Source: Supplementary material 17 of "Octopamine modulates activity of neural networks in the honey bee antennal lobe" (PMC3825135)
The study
The authors image calcium in olfactory output (projection) neurons of the antennal lobe, the first olfactory centre, in living, restrained forager honey bees (Apis mellifera carnica), and test what bath-applied octopamine does to background activity and odor responses.

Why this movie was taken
It is most likely one of the spontaneous (background) activity examples, with no odor given. The paper has such movies for four phases: before treatment, 1 mM octopamine, 10 mM octopamine and saline wash. Which phase or phases this file shows is not known. Projection neurons of the right antennal lobe were backfilled with the calcium dye Fura2-dextran, excited alternately at 340 and 380 nm (20x objective, CCD camera); a rise in the 340/380 ratio means more calcium. The movie is one grayscale panel; whether it is the ratio or raw fluorescence is not stated. Background recordings lasted 125 s at 4 Hz, which would match 500 frames. No clock, labels or scale bar are seen in the first and last frames.

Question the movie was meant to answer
Without odor, does the signal in the antennal lobe change over time, and if so where, how strongly and how synchronously?

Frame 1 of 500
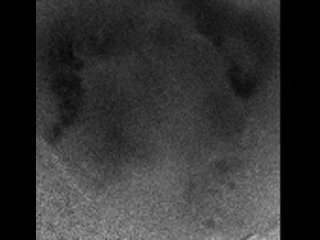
The projection neurons filmed here carry the antennal lobe's output. Each uniglomerular projection neuron spreads its dendrites in one of about 160 glomeruli, where receptor axons from the antenna excite it and local interneurons, mostly GABAergic, shape its firing; its axon runs to the mushroom body and lateral horn [PMC3807565]. From other work, these cells fire even in clean air, driven probably by spontaneous receptor spikes and the local network, and octopamine reaches every glomerulus from ventral unpaired median neurons, including one that signals sucrose reward. Spiking and synaptic input let calcium into the dendrites, where Fura2 reports it. A companion movie of the same lobe labels this recording as untreated background activity, and its calcium map brightens where this movie brightens, so brighter here very probably means more calcium.

In this frame the lobe occupies the broad, rounded central territory. The very dark, lumpy patches on both flanks are probably clusters of projection-neuron somata, since in honey bees these cells lie in clusters on the lobe's surface [PMC5040750] and dyed, resting cells give a low ratio; tracheae are not excluded. No glomerulus stands out yet. The grainier, brighter tissue beyond the lower margin is probably undyed, so its brightness need not mean high calcium. Activity must be judged from changes within each spot.

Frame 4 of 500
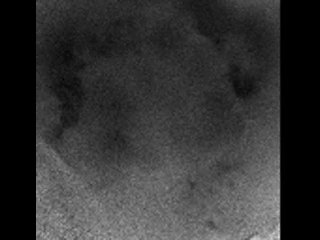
The projection neurons show no lobe-wide calcium event over these three frames, about 0.75 s if the recording ran at 4 Hz, but calcium is already changing in single glomeruli. A small glomerulus in the middle of the lobe gains about 12% by frame 4, and one just above the lower flank loses roughly 7%. Each change keeps to a patch of glomerular size, as expected when separate groups of projection neurons follow their own receptor axons and local inhibition. Both are weak enough to be lost in the grain of a single frame, which hides them from the eye.

Tissue on the lower flank of the lobe accordingly looks slightly darker at the end. The small dark spot that seems to sharpen there changes outline from frame to frame and is probably noise. The very dark flank patches keep their places and general shape, as fixed groups of cells would.

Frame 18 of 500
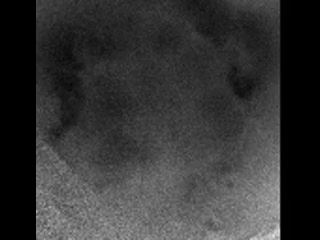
Projection neurons in single glomeruli now give brief, separate calcium transients. At frame 5 one glomerulus near the opposite flank jumps by roughly 25% for a single frame, about 0.25 s at 4 Hz, while most of its neighbours barely move. At frames 11 to 13 the glomerulus at the core of the lower-flank dark area rises by about 15% and falls back within about a second. Spontaneous receptor spikes arriving in one glomerulus, or a brief release from local inhibition, would produce such confined events; the movie cannot tell these apart. The lobe does not brighten or dim as a whole, so synchronous firing across all glomeruli is unlikely here.

The dark zone in the lower flank therefore seems to spread, thin and spread again because one glomerulus within it brightens and recovers. The brain also shifts slightly around frame 12, but by a small fraction of a glomerulus, too little to produce a rise of this size. Broad darker areas inside the lobe persist throughout, probably reflecting well-dyed glomeruli, with activity riding on top.

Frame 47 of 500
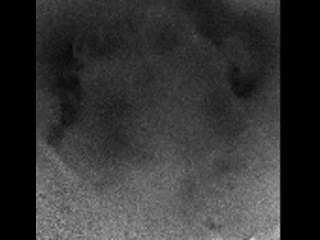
Projection neurons in the lower flank of the lobe fire in repeated, local bursts over these 29 frames, about 7 s at 4 Hz. The core glomerulus gains 20 to 25% at frame 23 and again at 39, and it is still high near 42. The glomerulus just above it keeps different times, peaking near 21 and 29, so the two alternate more than they coincide. Each burst climbs within a frame or two and mostly fades within a second, as expected of spike-driven dendritic calcium. Separate receptor drive, perhaps with inhibition passing between neighbours, would give this alternation.

Around frames 37 to 46 activity is broader: several glomeruli of the lower flank and of the opposite side rise by 10 to 17%. Undyed tissue beyond the opposite flank is bright then too and dims afterwards, so part of the opposite-side change is probably optical, not neuronal. The rim at the lobe's lower edge shifts slightly as well, but the bursts keep to single glomeruli, which movement of the whole brain would not do.

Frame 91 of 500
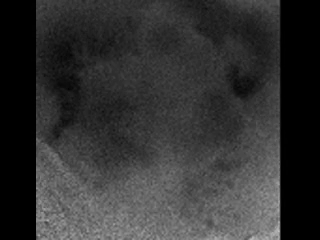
Calcium now drifts in opposite directions in two parts of the lobe over these 44 frames, about 11 s at 4 Hz. The large round glomerulus at the upper border and the big ones beside and below it rise slowly, by about 12 to 17% up to frame 76, while most glomeruli of the lower half sink by about 5 to 12% by frame 91. The upper rise could be slow excitation shared by a group of projection neurons, but it spreads past the lobe's upper border, so a slow focus or light change may add to it.

Brief local bursts ride on these drifts: the round upper glomerulus peaks at frame 56, the lower-flank core rises by about 9% near 59, and a glomerulus at the lower-flank edge gains 12% at 88. The lower-flank area is therefore dark at the end mainly because calcium there is lower, and the area near the opposite flank changes less. At 62 and 91 the lobe's edge carries a crisp rim that blurs in between, so the brain also moves a little, without explaining the opposite drifts.

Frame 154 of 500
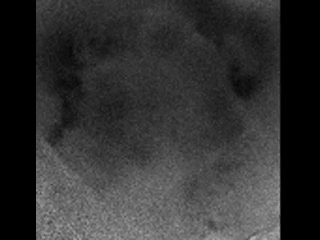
Projection neurons of the lower half of the lobe take turns in local bursts over these 63 frames, about 16 s at 4 Hz. A pair of glomeruli on the opposite side of the lower midline gains 12 to 13% near frame 104; the lower-flank core and its edge-ward neighbour rise at 116, a glomerulus near the lower midline at 120, and one at the lower-flank edge at 123, each by about 15%. The glomerulus just above the lower-flank core gives a larger burst of about 20% at 143, and the one below the core gains about 10% at 154. This moving pattern fits separate receptor drive to each glomerulus, perhaps with local interneurons linking neighbours, while the upper glomeruli slowly lose 7 to 11%.

Brain movement is real too. At frame 143 the lobe's lower edge carries a thin dark line beside its bright rim, as would arise if tissue shifted between the 340 and 380 nm exposures. The brightening at 143 lies inside glomeruli well away from that line, so it is probably neuronal; the lower-flank core looks compact then because its neighbour above has brightened.

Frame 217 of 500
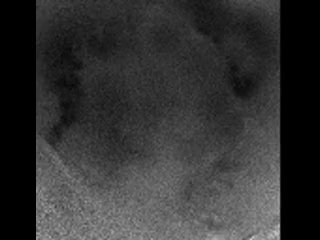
Background bursts spread to more parts of the lobe over these 63 frames, about 16 s at 4 Hz. A glomerulus on the upper part of the lower-flank side gains about 15% at frame 162; the lower-flank core gains about 22% at 170 and 16% at 188. Around 184 one glomerulus of the opposite side rises by 16%, at 193 another, next to the very dark patch on that side, rises by about 19%, and a third follows at 209. That dark patch brightens with its neighbour at 193, as expected if it holds somata of projection neurons serving nearby glomeruli, though scattered light could also link them.

The two flanks burst at different moments, which argues for local drive over a common rhythm. The lower-flank area can look steadily dark in widely spaced frames because each burst lasts only about a second. The rim at the lobe's lower edge is crisp at 165 and 217 and blurred at 185 and 207, so small brain movements continue.

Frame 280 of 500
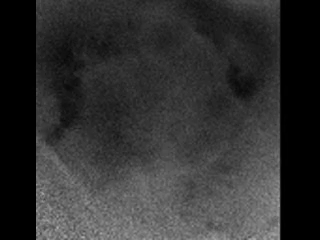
Projection neurons of the lower-flank group fire one glomerulus after another over these 63 frames, about 16 s at 4 Hz. The core glomerulus gains about 26% at frame 232; its edge-ward neighbour follows at 243, the core again with the one below it at 250, one at the lobe's edge at 257, the one just above the core by about 20% at 263, and the edge-ward neighbour again at 270. Successive bursts of 10 to 20% in adjacent glomeruli could mean that activity is passed along through the local network, or simply that each receives its own chance bursts of receptor spikes. The paling at 249 belongs to this series and is therefore probably a real calcium rise.

Near the opposite flank bursts are fewer and smaller, about 11% near 245 and 9% near 269, and one glomerulus there is about 10% higher at 280, which helps blur the area's lower corner. Several tissue borders also soften by then, so a small brain or focus movement adds to the change.

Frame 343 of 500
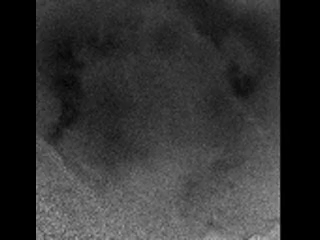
Local bursts continue on both sides of the lobe over these 63 frames, about 16 s at 4 Hz. The lower-flank core gains about 15% at frame 284, when the dark patch on that flank brightens strongly too, which fits somata there but is only a coincidence in time. At 291 one glomerulus near the lower midline and one near the opposite flank rise together by 14 to 17%. At 304 to 305 the core and its two neighbours burst together by 13 to 16%, so adjacent glomeruli sometimes share an event. On the opposite side a glomerulus gains about 15% at 330, together with the dark patch beyond it.

The lower-flank area looks dark in sparsely spaced frames only because these bursts fall between them. The large upper glomeruli also climb slowly again, by roughly 5 to 10%, and the round one adds a sharp peak of about 17% near 334. At 343 the lobe's lower edge carries paired bright and dark lines, and the structure beyond the margin has sharpened again, so the softening at 280 was reversible brain movement.

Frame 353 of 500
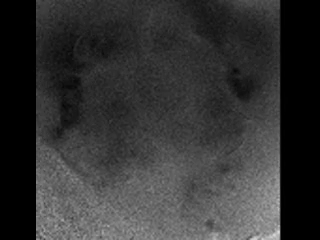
Several glomeruli become active at the end of these ten frames, about 2.5 s at 4 Hz. The large round glomerulus at the upper border jumps by about 14% at frames 351 to 352. In the lower flank the edge-ward glomerulus climbs by roughly 10 to 15% from 347 on, neighbours near the edge and lower midline gain about 6 to 8% by 352 to 353, and the core jumps by about 15% at 353 alone. The area near the opposite flank stays dark meanwhile, so the drive reaches some glomeruli and spares others.

The brain moves in the same moment. Between 351 and 353 thin lines sharpen along several borders of the lobe, and the tissue shifts by a small fraction of a glomerulus. That shift is far too small to raise a whole glomerulus by 15%, but a displacement between the two Fura2 exposures could add to it, so the single-frame paling at 353 is less secure than the rises that began before the shift. Undyed tissue beyond the opposite flank brightens by about 10% over the same frames and cannot be neuronal.

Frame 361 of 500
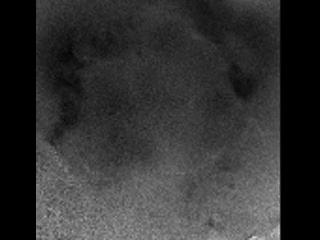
Brief bursts continue over these eight frames, about 2 s at 4 Hz, without involving the whole lobe. The lower-flank core drops back at frame 354, jumps again by about 15% at 357 for one or two frames, and its edge-ward neighbour bursts at 360 by roughly 14%. On the opposite side several glomeruli are raised by 9 to 12% between 354 and 358. Undyed tissue beyond them is also brightest near 356 and then dims, so part of that joint rise is optical, although a glomerulus-shaped patch stands out within it.

The lines along the lobe's borders largely vanish between 353 and 354, together with the lower-flank paling, so movement may have contributed to that one frame. Quick recovery alone does not rule out calcium: other bursts in this recording also lose about half their height within one frame. The rise at 357 comes without a comparable displacement and is more securely neuronal. Bursts on the two flanks overlap little in time, which again fits separate drive.

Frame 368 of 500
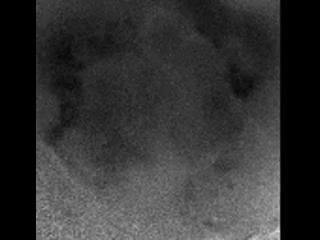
Projection neurons of the lower flank give one clear shared burst in these seven frames, about 1.75 s at 4 Hz. The core glomerulus and one nearer the lobe's edge gain 11 to 13% at frame 362 and fall back within about half a second, so the slight paling seen at 362 and 363 is probably real calcium. From 367 the glomerulus just above the core rises by about 10% and is still high at 368, while the core recovers a little. Neighbouring glomeruli are thus active at different moments, as separate receptor drive with local inhibition would allow.

The area near the opposite flank darkens as one of its glomeruli loses about 8% from its earlier raised level, which restores its sharper lower corner. If this reports dendritic calcium, drive to that group is falling while the lower flank becomes active. The lobe's lower edge also becomes a cleaner line, and the brain shifts slightly at 368, so small movement adds to how crisp that corner looks.

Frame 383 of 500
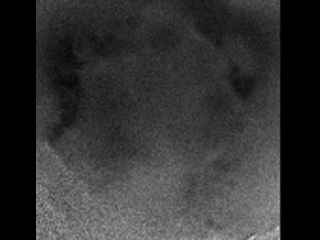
Activity passes through the lower-flank group over these 15 frames, about 3.75 s at 4 Hz. The core glomerulus climbs from frame 368 and the one below it gains about 10% at 371, which is the paling seen there; the core peaks at 374, and the glomerulus just above it and one toward the lobe's centre follow at 376 to 377 with gains of 16 to 18%. The burst thus appears first low and then higher up, perhaps because local interneurons or overlapping receptor volleys tie neighbours loosely together. By 378 to 381 the core is back to baseline and looks compact and dark.

Near the opposite flank one glomerulus rises by about 10% toward 383, out of step with the lower flank. The rounded area near the lobe's upper border is the large round glomerulus: it is about 8% raised at 369 and darker again by 378. At 371 the lobe's lower edge carries paired bright and dark lines, so the brain moves too, but the bursts outlast that frame and keep glomerular outlines, which favours calcium as their main cause.

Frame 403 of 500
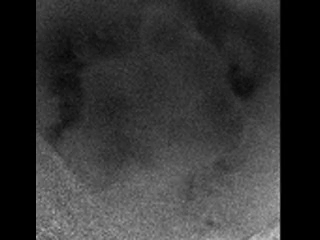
Two sharp, separate bursts open these 20 frames, about 5 s at 4 Hz. A glomerulus near the opposite flank peaks at frame 384 with a gain of about 14%, and the lower-flank core jumps by about 21% at 386, within a single frame, then halves by 387 and is nearly back by 388. Their half-second offset could be chance. Around 389 the large round upper glomerulus and one on the upper lower-flank side rise by 11 to 13%. Such confined, fast rises fit brief volleys of receptor spikes reaching one glomerulus at a time.

Afterwards the lobe is quieter: from 393 to 402 rises in the lower flank stay below about 10%, the large upper glomeruli lose several percent, and the area near the opposite flank loses about 11% in one glomerulus, so both areas end fairly dark. The paired lines along the lobe's lower edge persist at 390, when the core has already recovered. Movement and the burst therefore come apart in time, which weakens movement as the cause of the paling at 386.

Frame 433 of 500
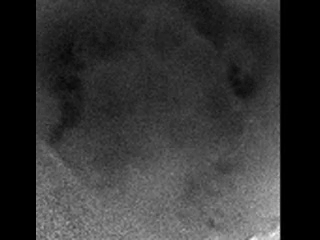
Bursts alternate between the two sides of the lobe over these 30 frames, about 7.5 s at 4 Hz. At frame 408 the group near the opposite flank gives its strongest event so far since frame 5, with one glomerulus up by about 20% and its neighbours by less, so that area looks diffuse and pale. At 415 the glomerulus just above the lower-flank core gains about 24%, at 422 the core gains 14%, and at 426 the upper one bursts again by 15%. A shared event within one neighbourhood followed by activity elsewhere fits local drive and perhaps inhibition between groups, not one common rhythm.

A small dark spot just below the opposite-flank area keeps its place, so it is probably fixed anatomy, perhaps a small soma. From 430 undyed tissue near the far lower margin brightens by about 20% within a second. It holds no glomeruli and changes together with its surroundings, so movement or a light effect is more likely than neuronal calcium.

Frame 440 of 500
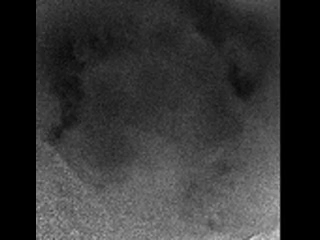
More glomeruli are raised together in these seven frames, about 1.75 s at 4 Hz, than at any earlier point, but part of this is not neuronal. On the opposite side several glomeruli gain 10 to 14% near frame 435. Undyed tissue beyond the lobe brightens at the same time, by about 20% near the far lower margin and by 4 to 6% below the lobe, and a joint change in tissue without glomeruli points to movement or illumination.

The lower-flank group goes clearly beyond that background. Its edge-ward glomerulus and its core rise by 15 to 18% at 437, and the glomerulus toward the lower midline follows at 439 with about 17%. These rises keep their glomerular shapes and come one after another, so they probably report bursts of projection-neuron firing. By 440 the opposite-side group and the outer parts of the lower flank have fallen again, and so both areas look darker than at 433, without needing shared inhibition. Crisp lines at the lower rim and flank patch at 440 show that the brain moves as well.

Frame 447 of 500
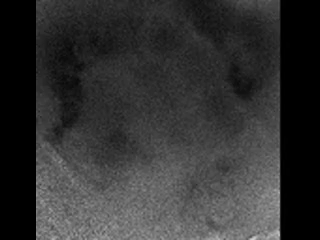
The lower-flank burst ends while other glomeruli start over these seven frames, about 1.75 s at 4 Hz. The core glomerulus loses about 15% by frame 447, which leaves its dark, compact appearance, and the one toward the lower midline declines too. Two glomeruli in the middle of the lobe gain 11 to 13% at 442 to 443, one inside the opposite-flank group gains about 13% at 446, and the one just above the lower-flank core is rising again at 447. The area near the opposite flank looks faint by then because one or two of its glomeruli have brightened.

The two sides are therefore out of step within about a second, which argues against one shared drive across the lobe. Each group of projection neurons probably follows its own receptor input, shaped by local interneurons. The undyed tissue beyond the far lower margin fades back over the same frames, so its brightening was a separate, reversible change. The rim at the lower edge still varies in crispness, but it does not follow these glomerular changes.

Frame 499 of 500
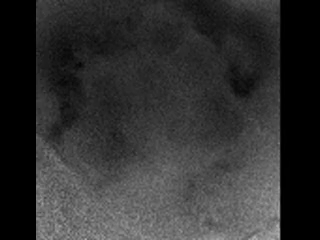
The projection neurons keep firing in local bursts to the end of the recording, about 13 s more at 4 Hz. The lower-flank core gives its largest event at about frame 460, gaining about 27% together with weaker rises in three neighbours; the glomerulus just above it follows at 470 with about 17%, one on the opposite side at 479 with 15%, the round upper one at 481, and the core again near 494. The brain shifts slightly at 461 to 462, but much too little to account for a rise of that size.

The large upper glomeruli meanwhile sink to their lowest level, about 7 to 11% below the start near frame 476. This could be a slow loss of tonic drive, or slow focus change and dye bleaching, since the undyed tissue falls by only about 3%.

Across the movie, then, projection neurons are active without odor. Their bursts last about a second and mostly stay within one glomerulus or a few adjacent ones, with no event that involves the whole lobe.

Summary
Projection neurons collect receptor input in the glomeruli, under control by local interneurons, and send it to the mushroom body and lateral horn. A companion movie of the same lobe labels this recording as untreated, and its calcium map follows the brightness seen here, so brighter very probably means more calcium. Over about 125 s (assuming 4 Hz), single glomeruli gave repeated calcium bursts of about 10 to 27% that rose within a frame or two and faded within about a second. The lower-flank core burst near frames 23 and 39 (6 and 10 s), 170 (42 s), 232 (58 s), 386 (96 s) and 460 (115 s); the glomerulus just above it near 29, 143, 263 and 415; the group near the opposite flank near 5, 193, 291 and 408. The large upper glomeruli also rose slowly by 12 to 17% up to frame 76, sank, rose less around 330 to 350 and ended about 7 to 11% below their start. The brain moved slightly throughout, with edge lines at 143 and 353.

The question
Yes: without odor the signal changes over time, and the changes are local. Glomeruli fluctuate by about 2 to 5% (standard deviation) around their own slow baseline, against under 1% in most undyed tissue, and measured movement would produce only about 0.3% or less. Synchrony is weak. Pairs of glomeruli are on average nearly uncorrelated (median about 0.06 after shared background is removed), close neighbours more so (about 0.35 without that correction), and a few pairs near the opposite flank reach 0.5 to 0.66; shared input, local interneurons or scattered light could each cause that. Only at frame 437 were as many as seven of 21 glomeruli raised together, when undyed tissue brightened too. This movie alone says nothing about octopamine.

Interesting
First, neighbouring lower-flank glomeruli often burst in turn (frames 232 to 270, 371 to 377, 460 to 470). Activity may pass through local interneurons, or each may receive its own receptor spikes. In other work on bee lobes, one glomerulus's calcium helped predict another's without odor [PMC10299490]. Silencing the antenna or blocking GABA receptors would separate these.

Second, the very dark patch beyond the opposite flank fluctuates with several glomeruli next to it (correlation about 0.4 to 0.6), suggesting that it holds projection-neuron somata. Scattered light is the main alternative; confocal imaging of the dyed cells would test it.

Third, the slow rise and fall of the upper glomeruli is large but spreads past the lobe's border, so it may be shared excitation or a focus drift. Recording at two depths would tell. In the companion movie the quick fluctuations look roughly half as large in 10 mM octopamine and stay small after the wash, but its scale is unknown and run-down with time is not excluded, so this is only a lead.

